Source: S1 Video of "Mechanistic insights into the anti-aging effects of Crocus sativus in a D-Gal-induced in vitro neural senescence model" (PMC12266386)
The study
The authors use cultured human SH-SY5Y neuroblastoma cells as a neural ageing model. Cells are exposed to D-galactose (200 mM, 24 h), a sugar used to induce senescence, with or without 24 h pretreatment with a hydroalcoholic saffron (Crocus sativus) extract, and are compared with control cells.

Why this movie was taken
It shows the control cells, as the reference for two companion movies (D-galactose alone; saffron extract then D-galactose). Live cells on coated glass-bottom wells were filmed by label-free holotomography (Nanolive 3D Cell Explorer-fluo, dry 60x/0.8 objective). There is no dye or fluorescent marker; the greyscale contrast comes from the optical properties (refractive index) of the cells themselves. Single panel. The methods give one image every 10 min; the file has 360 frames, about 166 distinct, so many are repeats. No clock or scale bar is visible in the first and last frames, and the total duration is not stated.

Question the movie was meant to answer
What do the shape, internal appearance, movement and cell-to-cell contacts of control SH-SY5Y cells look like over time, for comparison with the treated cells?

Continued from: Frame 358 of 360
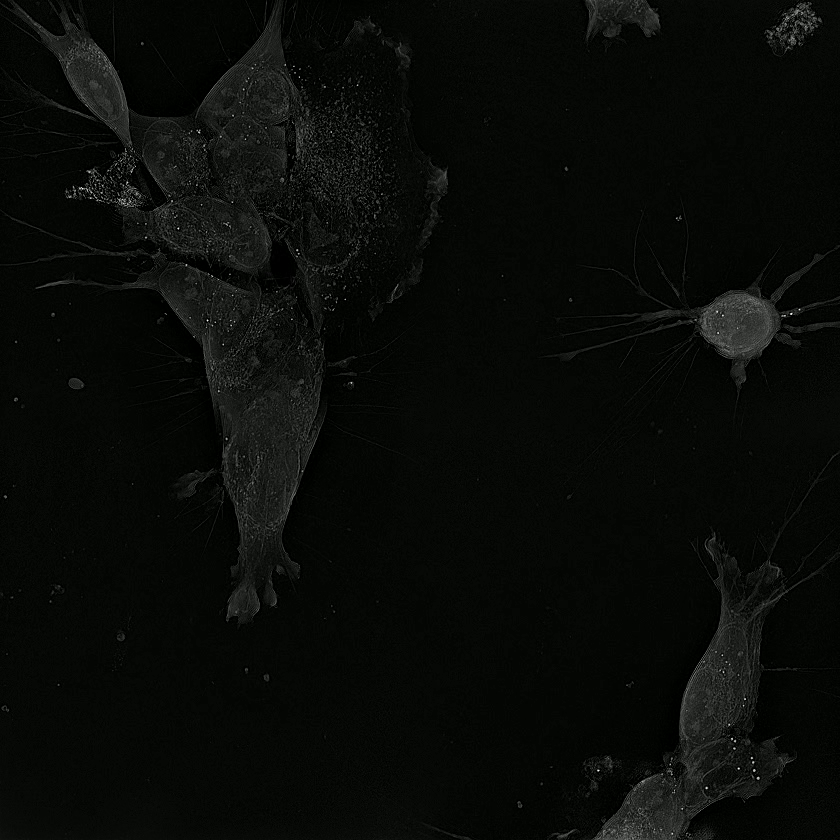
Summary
Control SH-SY5Y cells crawl by pulling bodies along gripping processes, probably through actin-driven protrusion and actomyosin contraction, and they divide. The file holds about 144 distinct images; at 10 min each the movie spans about 24 h, though no clock confirms this.

Sparse, polarised cells and small clusters (frame 1) meet, exchange places and spread around a flat granular cell (frames 46–113). They pull into a tight heap while processes stay anchored (about frames 138–173). From frame 206, cells emerge behind broad lamellae, and by frame 256 the heap separates into polarised cells with thin contacts. Some anchors yield, while others snap and leave fragments.

One upper-left cell divides between frames 23 and 31, with plate, separated chromosome masses and furrow visible. A heap cell very probably divides between frames 331 and 341, and a droplet-bearing cell probably does between 336 and 338. A multipolar cell detaches at the lower right and rounds abruptly (by frame 293), squares under tension by 311, then springs away as its links fail (frames 326–358), undivided throughout. At the end, the flat cell extends a broad ruffled lamella, and the emerged group remains elongated beneath the heap.

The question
Control cells are mostly spindle-shaped or multipolar, with filopodia, lamellae and long processes. Nuclei, some with nucleolus-like spots, and small refractile granules are visible, but granule load and spreading vary widely. Cells move in steps and make, slide along and break contacts, from filopodial touches to multicellular heaps. Frames 1, 28, 113, 233, 311 and 358 show this range. Very dense, folded sheets beside the cells match deposits on the glass and are probably debris, so they should not be counted as granularity.

The movie clearly answers the descriptive question. It only partly serves as a baseline: it is one field with few cells, overlap hides identities, and no scale or clock allows calibrated speeds. It cannot by itself show any effect of D-galactose or saffron, and flat, granular shape alone does not identify senescence. In the companion fields, the few D-galactose cells stay almost in place without long processes, whereas the saffron-pretreated cells keep moving in clusters with processes; one field each cannot establish cause.

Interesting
Severed anchors. Processes repeatedly break and leave fragments (by frames 88, 173, 233, 256 and 346); one fragment rounds, then loses its contrast within about 30 min, and another disappears as a process reaches it. Tip adhesion may outlast the stem's strength, shedding cytoplasm. Breakage is quite certain, its mechanism is not. Image paxillin and membrane markers, with and without myosin II inhibition.

A persistent flat, granular cell. It shows a large nucleus beside its granules, is covered, uncovered and finally spreads (frames 1, 113, 358), although continuous identity through the heap is uncertain. It could be the line's large, flat, substrate-adherent type (PMC12289780) or spontaneously senescent. Its dynamism does not exclude senescence. Track it, then stain for vimentin, p21, senescence-associated β-galactosidase and EdU uptake.

Two kinds of rounding. Dividing cells round, form a plate and separate within about 40–60 min, then flatten. The multipolar cell instead stays compact for about 4 h from frame 293, keeping a nucleus-like outline for at least the first part, and does not divide; a daughter also rounds and re-flattens by frame 358. Such rounding may reflect tension or lost adhesion, which in other cells mimics mitotic rounding (PMC10165398); I am fairly sure it is not mitosis. A histone reporter with myosin inhibition or laser cutting of processes would test this.

